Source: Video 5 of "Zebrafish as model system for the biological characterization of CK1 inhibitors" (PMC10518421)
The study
The authors compare human and zebrafish forms of the kinase CK1 in vitro, then treat zebrafish embryos with small-molecule CK1δ inhibitors, or lower CK1δA or CK1δB with morpholinos, and examine development and the heart.

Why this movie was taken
It belongs to a set of heart movies of embryos given DMSO, inhibitor G2-2 or G2-3, or a control, csnk1da or csnk1db morpholino. This wild-type strain (TüAB) embryo is labelled "400 µM csnk1da MO": a translation-blocking morpholino against csnk1da (CK1δA), injected into the yolk of the fertilised egg. It is a single-panel, transmitted-light colour view of the heart region of a live embryo held in 2.5% methylcellulose; no fluorescent marker is described. The age is probably 72 h post fertilisation (matching stills), but movies were also taken at 48 h. Frame interval and scale are not given.

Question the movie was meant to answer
What do the heart's shape, beating and blood movement look like in an embryo injected with this morpholino?

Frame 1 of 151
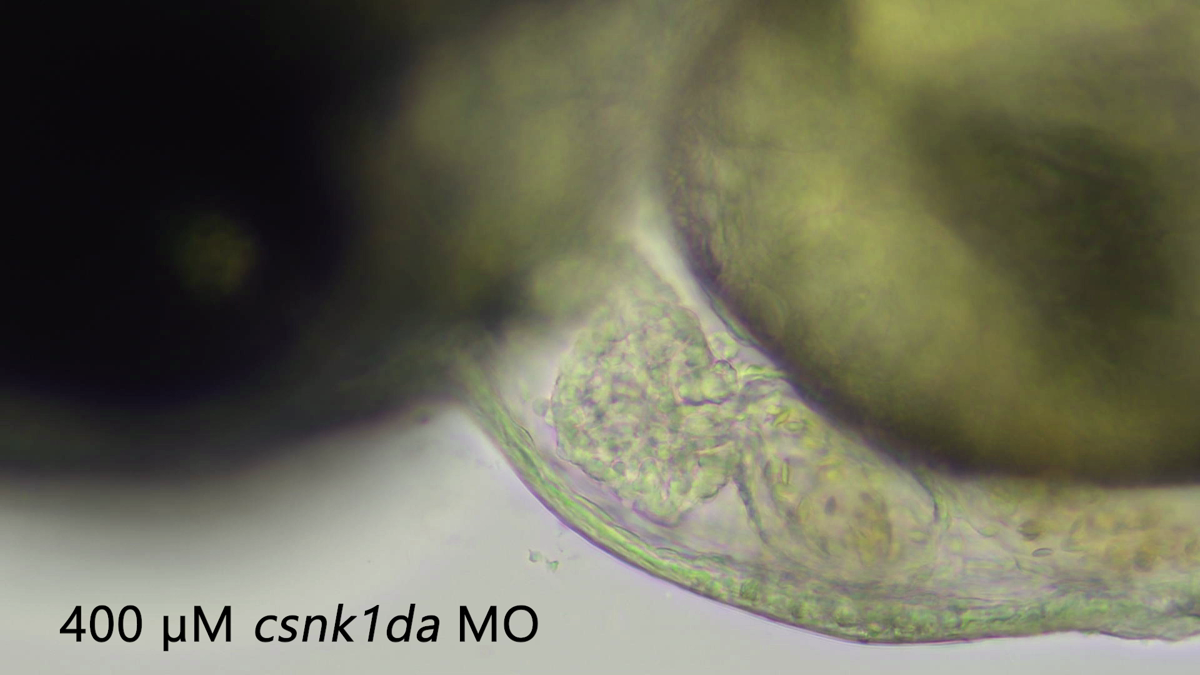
This is the two-chambered heart of a zebrafish embryo, lying in its pericardial sac between the eye and what is probably the yolk. Blood normally returns over the yolk to the sinus venosus, enters the thin-walled atrium, crosses the atrioventricular canal into the thicker ventricle, and leaves by the outflow tract toward the gills and head. A pacemaker at the inflow fires first, and a delay at the canal makes the atrium contract before the ventricle. The morpholino blocks translation of csnk1da mRNA, so the movie asks whether a heart built with less CK1δA kinase still forms, loops, beats and pumps.

Both chambers have formed. The compact, cobbled chamber nearer the head is probably the ventricle, its texture coming from closely packed myocardial cells. Behind it, the paler sac holding yellowish, oval erythrocytes is probably the atrium, joined to it at a narrow waist. The chambers lie almost end to end, whereas they overlap in the same study's control-morpholino embryo. That could mean incomplete looping, a younger stage or a different tilt. The erythrocytes are also sparser than in that control.

The ventricle shows no obvious pool of blood while the atrium holds cells, which would suit ventricular systole with atrial filling, but a single frame cannot establish phase or beating. The clear fluid around the heart is not obviously wider than in the control, so gross oedema is unlikely.

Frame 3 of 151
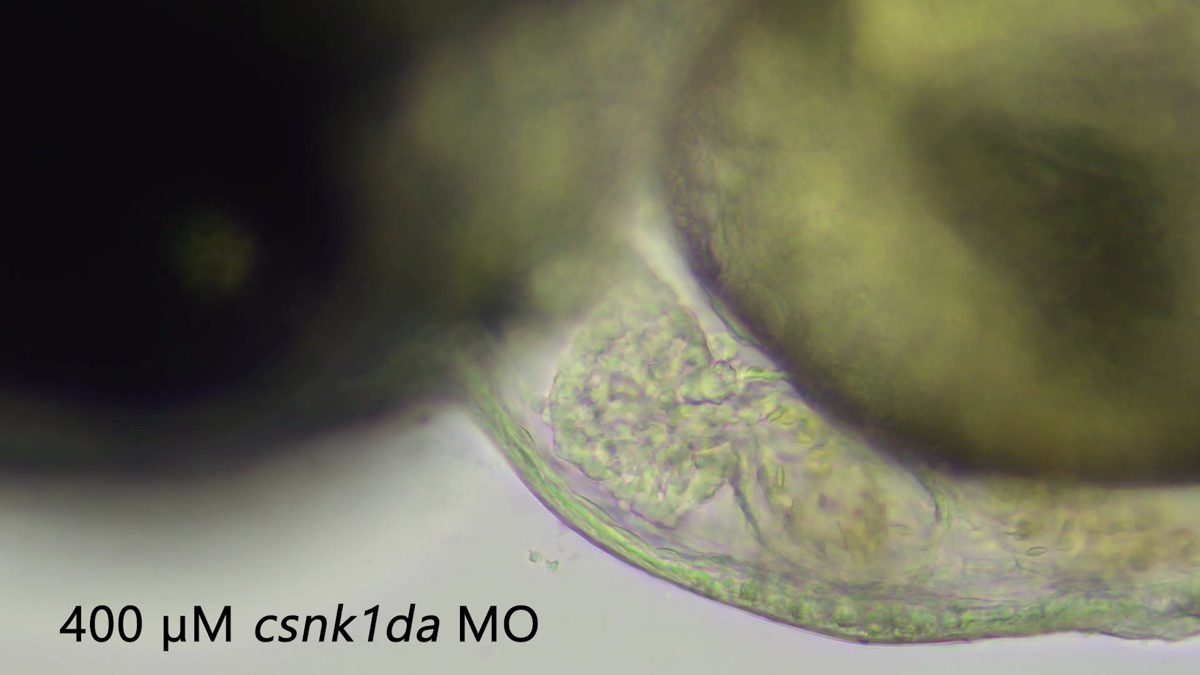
The heart is alive and moving, and the first change shows mainly in the atrium and its blood. The erythrocytes there have rearranged: the rounded cluster in the deep part of the atrium has lost its sharp outline and edged slightly toward the atrioventricular canal, while single cells nearer the canal have turned or changed place. Blood along the yolk has crept slightly toward the heart, so the inflow is not stagnant.

The ventricle keeps its compact, cobbled shape, its outer wall bulging only marginally toward the pericardium. That would suit a ventricle at the end of systole or just starting to relax, while the atrium is in the last, slow part of its filling: it has lost none of its blood and venous cells are still arriving. The very start of atrial contraction, or a tug from the neighbouring chamber, would look similar, because no erythrocytes are clearly seen crossing the canal.

Reduced CK1δA has therefore not abolished motion here, but this fraction of a cycle gives no rate or pumping strength.

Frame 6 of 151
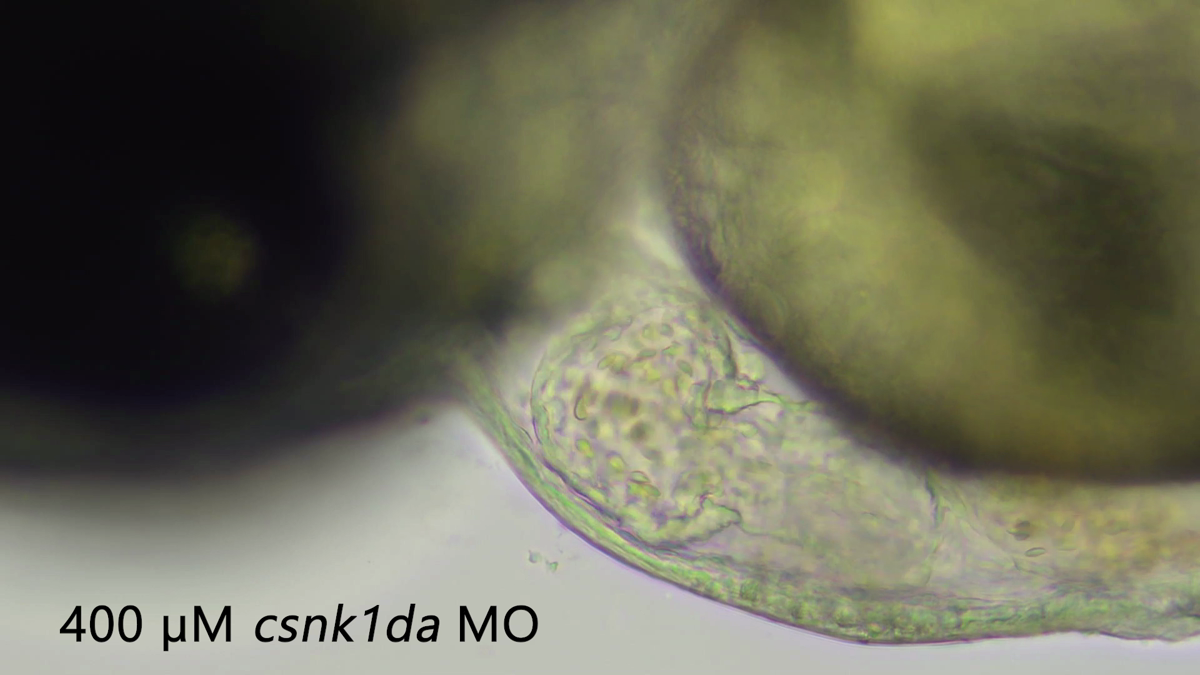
The atrium has contracted and driven its blood through the atrioventricular canal into the relaxed ventricle. The erythrocytes first drift toward the canal, then blur into streaks pointing at it, and by now the atrium is pale and almost empty of them, though its canal end is still wide. The ventricle holds many oval erythrocytes in an opened lumen, and its outer wall has moved out toward the pericardium, leaving a thinner rim of myocardium. The slow start and rapid finish suit a wave of atrial shortening, probably calcium-triggered actomyosin contraction spreading from the inflow, while the ventricle is still slack.

This direction of transfer supports the chamber identities given earlier and ventricular end-systole at the start. At the inflow, the erythrocytes stop and slip back by only a fraction of a cell length as the atrium squeezes, so a little pressure reaches the veins but no strong backflow shows there. With CK1δA targeted, atrial contraction and forward filling of the ventricle still work here; ventricular ejection remains to be seen.

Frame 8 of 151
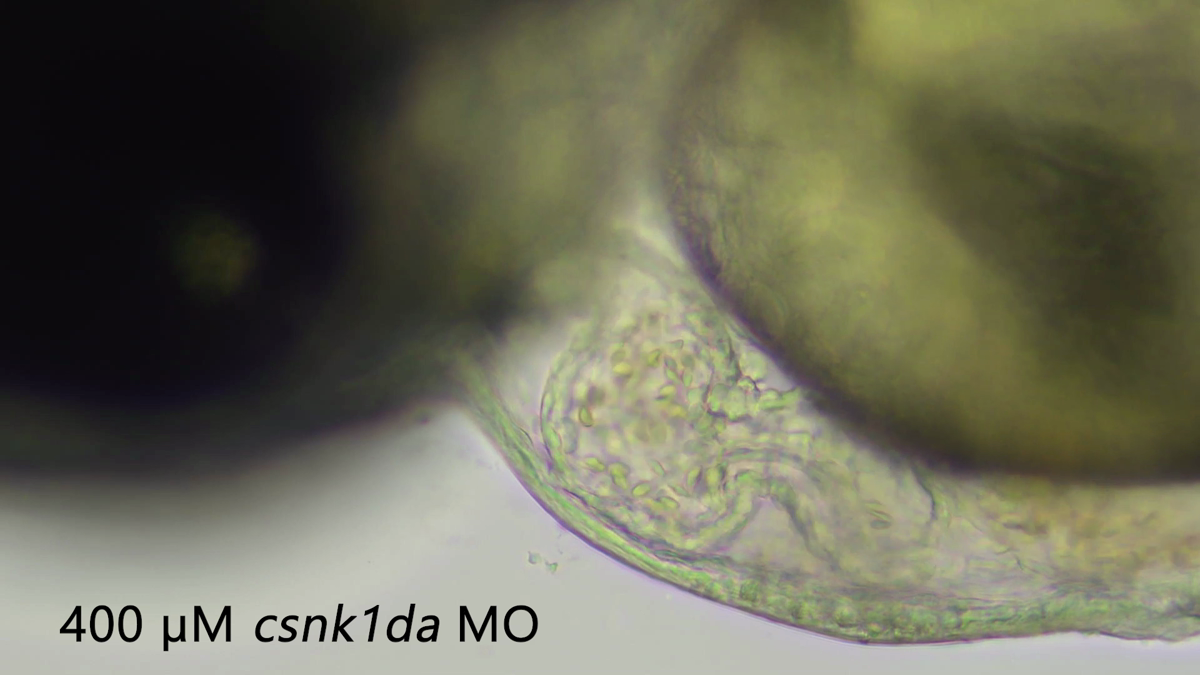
The contraction has reached the canal end of the atrium, and the ventricle is probably just starting its own systole. The atrial wall beside the canal folds inward into a deep notch, leaving clear pericardial fluid outside it, while the canal draws out into a narrow passage with close, parallel walls.

The ventricle stays full as this happens, then its outer wall retreats slightly from the pericardium and its erythrocytes sit closer together. This order suits the conduction delay at the canal: the ventricle tenses only after filling. The canal walls and their endocardial lining are probably being pressed together, limiting backflow, though closure itself is not resolved.

A few erythrocytes now show in the atrium near the inflow, where the blood column over the yolk has turned round and is moving toward the heart. They are most likely early refilling, as the deep part of the atrium relaxes while its canal end is still narrow. Remnants or slight regurgitation remain possible. No ejection into the outflow tract is visible yet.

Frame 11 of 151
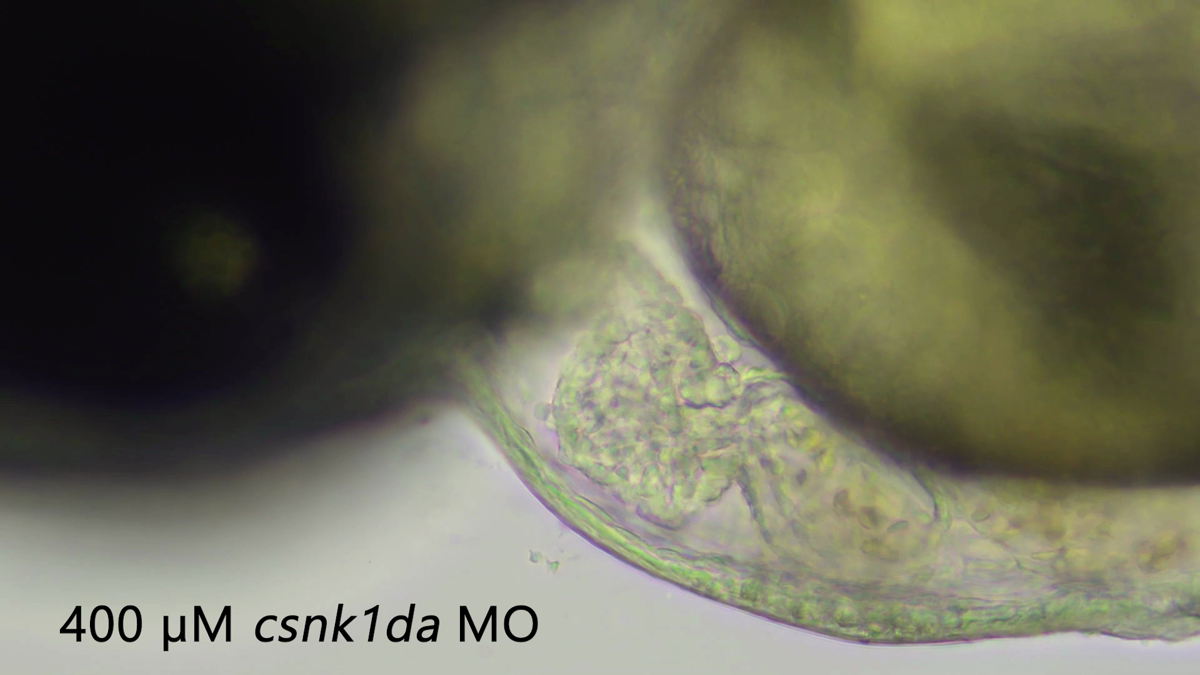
The ventricle has gone into systole and emptied, while the atrium relaxes and refills. The ventricular erythrocytes first blur and lose their open spacing, most abruptly at the start. The lumen then disappears from view, and the outer wall draws away from the pericardium as the myocardial cells bunch into the cobbled texture seen at the beginning. That return supports the earlier reading of the first frame as ventricular systole. Calcium-triggered actomyosin shortening throughout the wall probably drives it.

The blood most likely left through the outflow tract, but that exit is too blurred to show it. Meanwhile erythrocytes gather in the atrium, both near the inflow and close to the canal. Venous return probably supplies most of them, because the blood column over the yolk surges toward the atrium during the ejection itself, perhaps helped by the shrinking ventricle pulling on the relaxed atrium. The cells beside the canal appear as the ventricle squeezes, so some regurgitation remains possible; in other zebrafish embryos reversing flow at the canal is pronounced on the second and third days, before valves form (PMC2773122).

In this csnk1da morphant, then, the chambers contract in sequence, and the ventricle empties strongly in this beat.

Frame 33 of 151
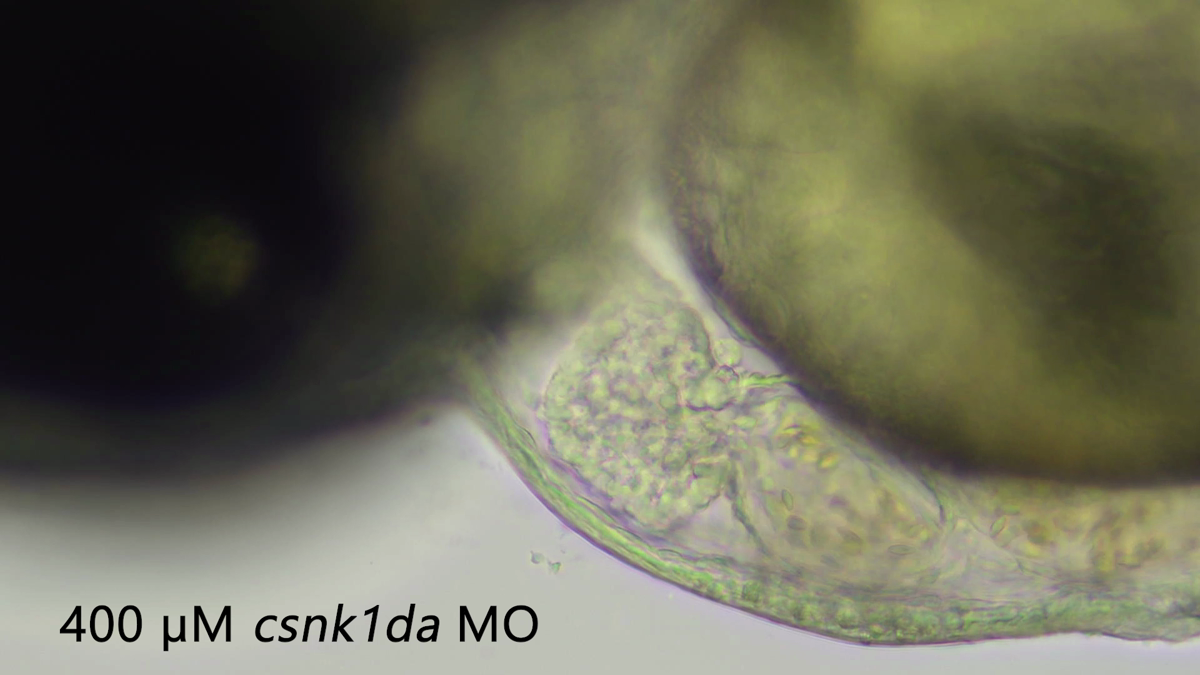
The heart repeats its cycle without visible failure, so the earlier beat was not an isolated one. In the latest beat the atrium again sends its erythrocytes abruptly into the slack ventricle, the canal-end wall folds in, and the ventricle then squeezes back to its compact, cobbled state. The order is unchanged, as is the roughly ten-frame spacing between similar states. That suits a regular pacemaker and intact delay at the canal, though without the frame interval no rate can be given.

This beat also weakens the case for strong regurgitation. Through the first half of ejection the atrium stays pale and the canal narrow; it reloads fast only as ejection ends, about a frame behind the ventricle's loss, while the blood column over the yolk surges toward it. Venous return therefore probably supplies most of the refill, and slight leakage remains possible. The inflow then stalls and begins to slip back. By now the atrium is fully loaded and the ventricle marginally wider, probably beginning to relax just before the next atrial contraction.

Neither chamber progressively swells and the pericardial space is no larger, so pumping appears steady over these few beats in this morphant.

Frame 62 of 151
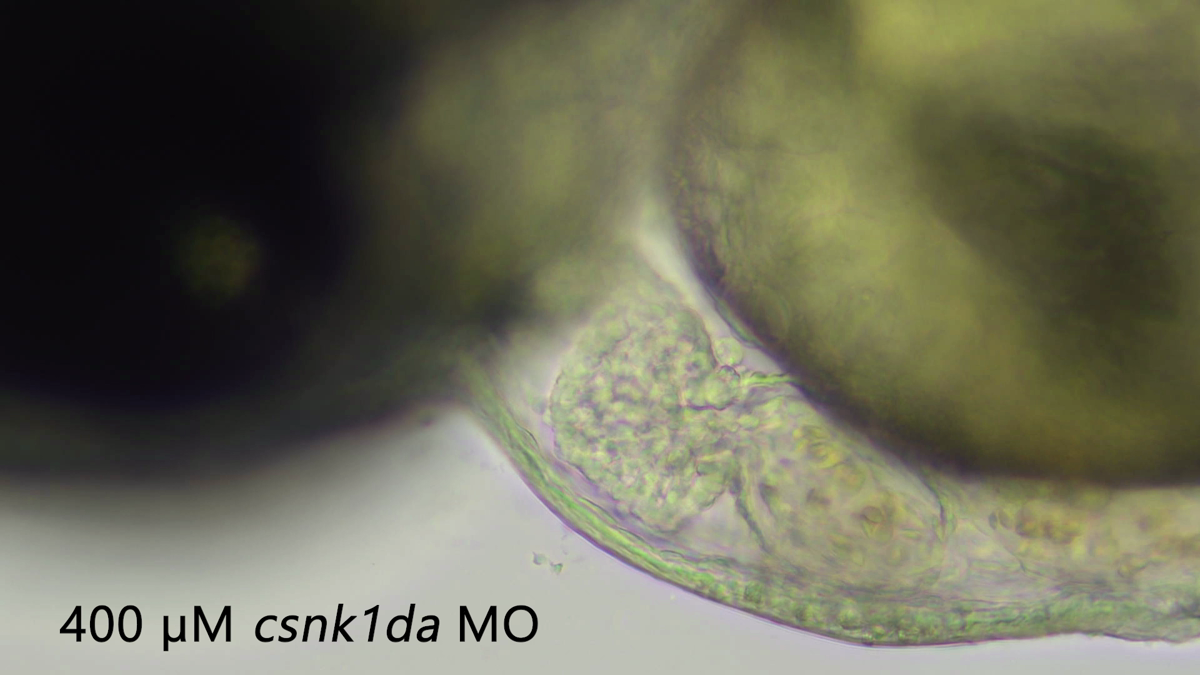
The heart has passed through roughly three more cycles and pumps in the same way, with chamber order, spacing and filling unchanged, so this morphant holds a steady rhythm without dropped ventricular beats in the cycle followed closely. The latest beat shows uneven pacing: the atrium hands over its erythrocytes within about two frames, the ventricle stays full only briefly and loses nearly all of them over the next three, and the atrium regains more than half of its load in that same ejection, topping up slowly afterwards. Fast shortening of both chambers, a venous surge and a slower passive tail would produce this. The ventricle is compact again, with the atrium a little less loaded than before, so this is a slightly earlier phase rather than a lasting change.

Rounded cells on the outer heart surface by the canal, toward the yolk, swing with each beat but stay attached. They might be proepicardial cells, which in other zebrafish embryos form a cluster near this junction and a cellular bridge from pericardium to heart by 72 h (PMC4048602), or simply folded canal wall. One or two small round cells also ride on the ventricle's outer surface and could have settled there in the same way; no marker tells.

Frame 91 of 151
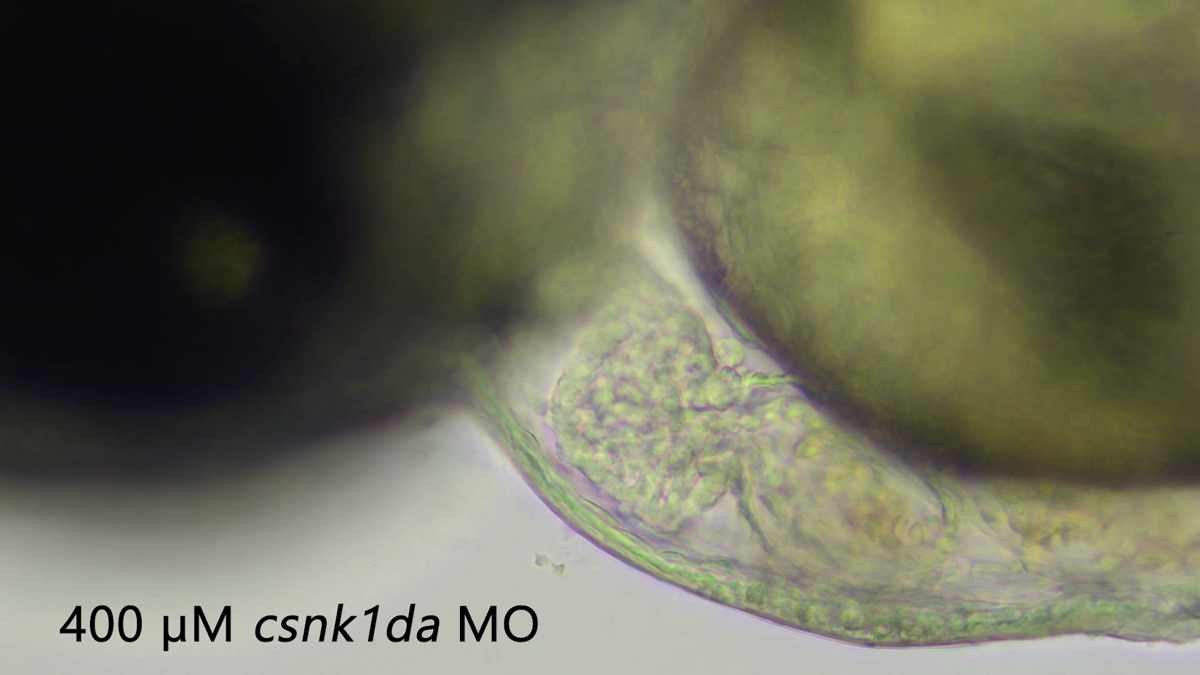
The heart keeps the same coordinated beat, with no sign of tiring: at 29 frames after the last note, about three cycles at the earlier spacing, the ventricle is back in its compact, emptied state and the atrium is refilling. The ventricle's contracted size and the pericardial space are essentially unchanged, so blood and fluid are not visibly building up.

The latest beat shows the canal's part more clearly. As the atrium contracts, the canal walls spread apart and blurred blood points through them. With the ventricle full, those walls draw into a narrow passage while many erythrocytes are still inside and the outer wall has barely retreated. Most then vanish from the lumen as the atrium stays pale. Narrowing before most ejection probably limits backflow, through contracting canal muscle and pressed-together endocardial cushions, though neither is resolved.

Lowered CK1δA therefore leaves this function working here; a mild change in rate or stroke volume would need the control.

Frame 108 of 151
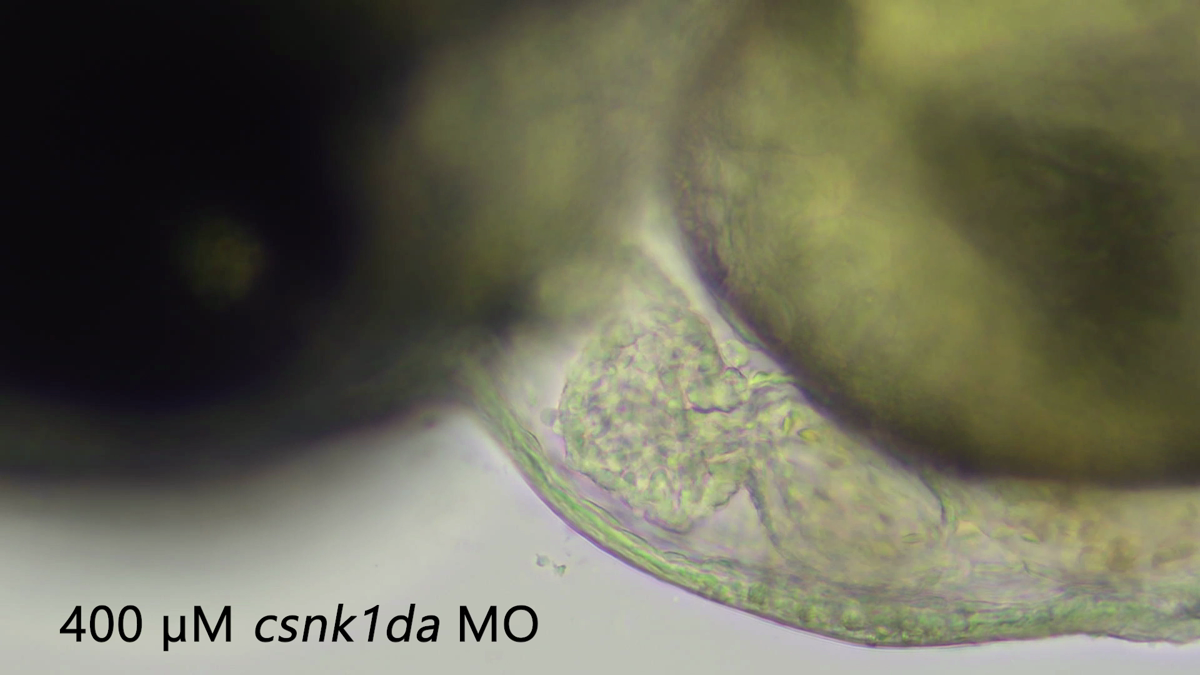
The heart keeps its rhythm: the emptied, early-refilling state recurs after ten frames, matching the earlier spacing. The ventricle is slightly smaller and the atrium paler than at the last note only because this is an earlier phase, just after ejection.

The latest beat shows a short pause between filling and ejection. Erythrocytes blur as the atrium pushes them across, then appear as sharp ovals throughout the full ventricle, some lying right against its thin wall, before vanishing as it squeezes. Blood has therefore nearly stopped for a moment, probably while the conduction delay holds off ventricular contraction and the canal narrows.

As the ventricle empties, a few erythrocytes appear in the atrium beside the canal, on the yolk side, while much of the chamber is still pale. Venous blood running along that wall could bring them, but so could slight regurgitation, so the earlier view that venous return supplies most of the refill stands without excluding a leak.

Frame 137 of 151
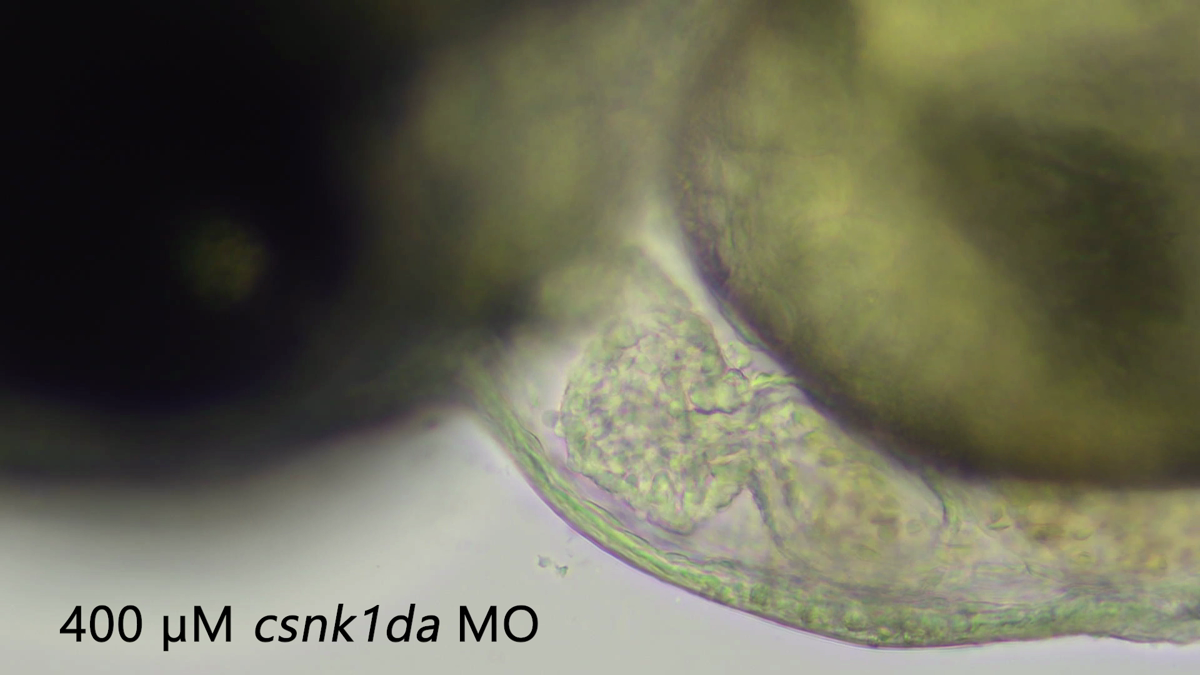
The heart is still beating steadily: about three cycles on at the earlier spacing, the ventricle is compact and emptied again and the pericardial space has not visibly grown. The atrium holds slightly more blood than at the last note although the phase is almost the same, probably because the number of erythrocytes arriving differs from beat to beat.

The latest beat shows how the ventricle depends on the atrium. While the atrium fills with sharply outlined, slow erythrocytes, the ventricle shows no obvious blood. Its outer wall eases out a little just before the atrial cells begin streaking at the canal, so relaxation starts first, but most of the widening, and nearly all the visible blood, comes within about two frames as the atrium empties. Atrial contraction therefore appears to supply most ventricular filling here. A small early share drawn by ventricular recoil is possible, because other work in zebrafish embryos describes both an early suction wave and an atrial wave (PMC2773122), and plasma free of cells would not show.

During ejection, erythrocytes reappear deep in the atrium while the ventricle still holds some, and the column over the yolk surges inward. That favours venous return over the leak raised last time, without excluding it. In this morphant, the relaxing atrium still works as a reservoir.

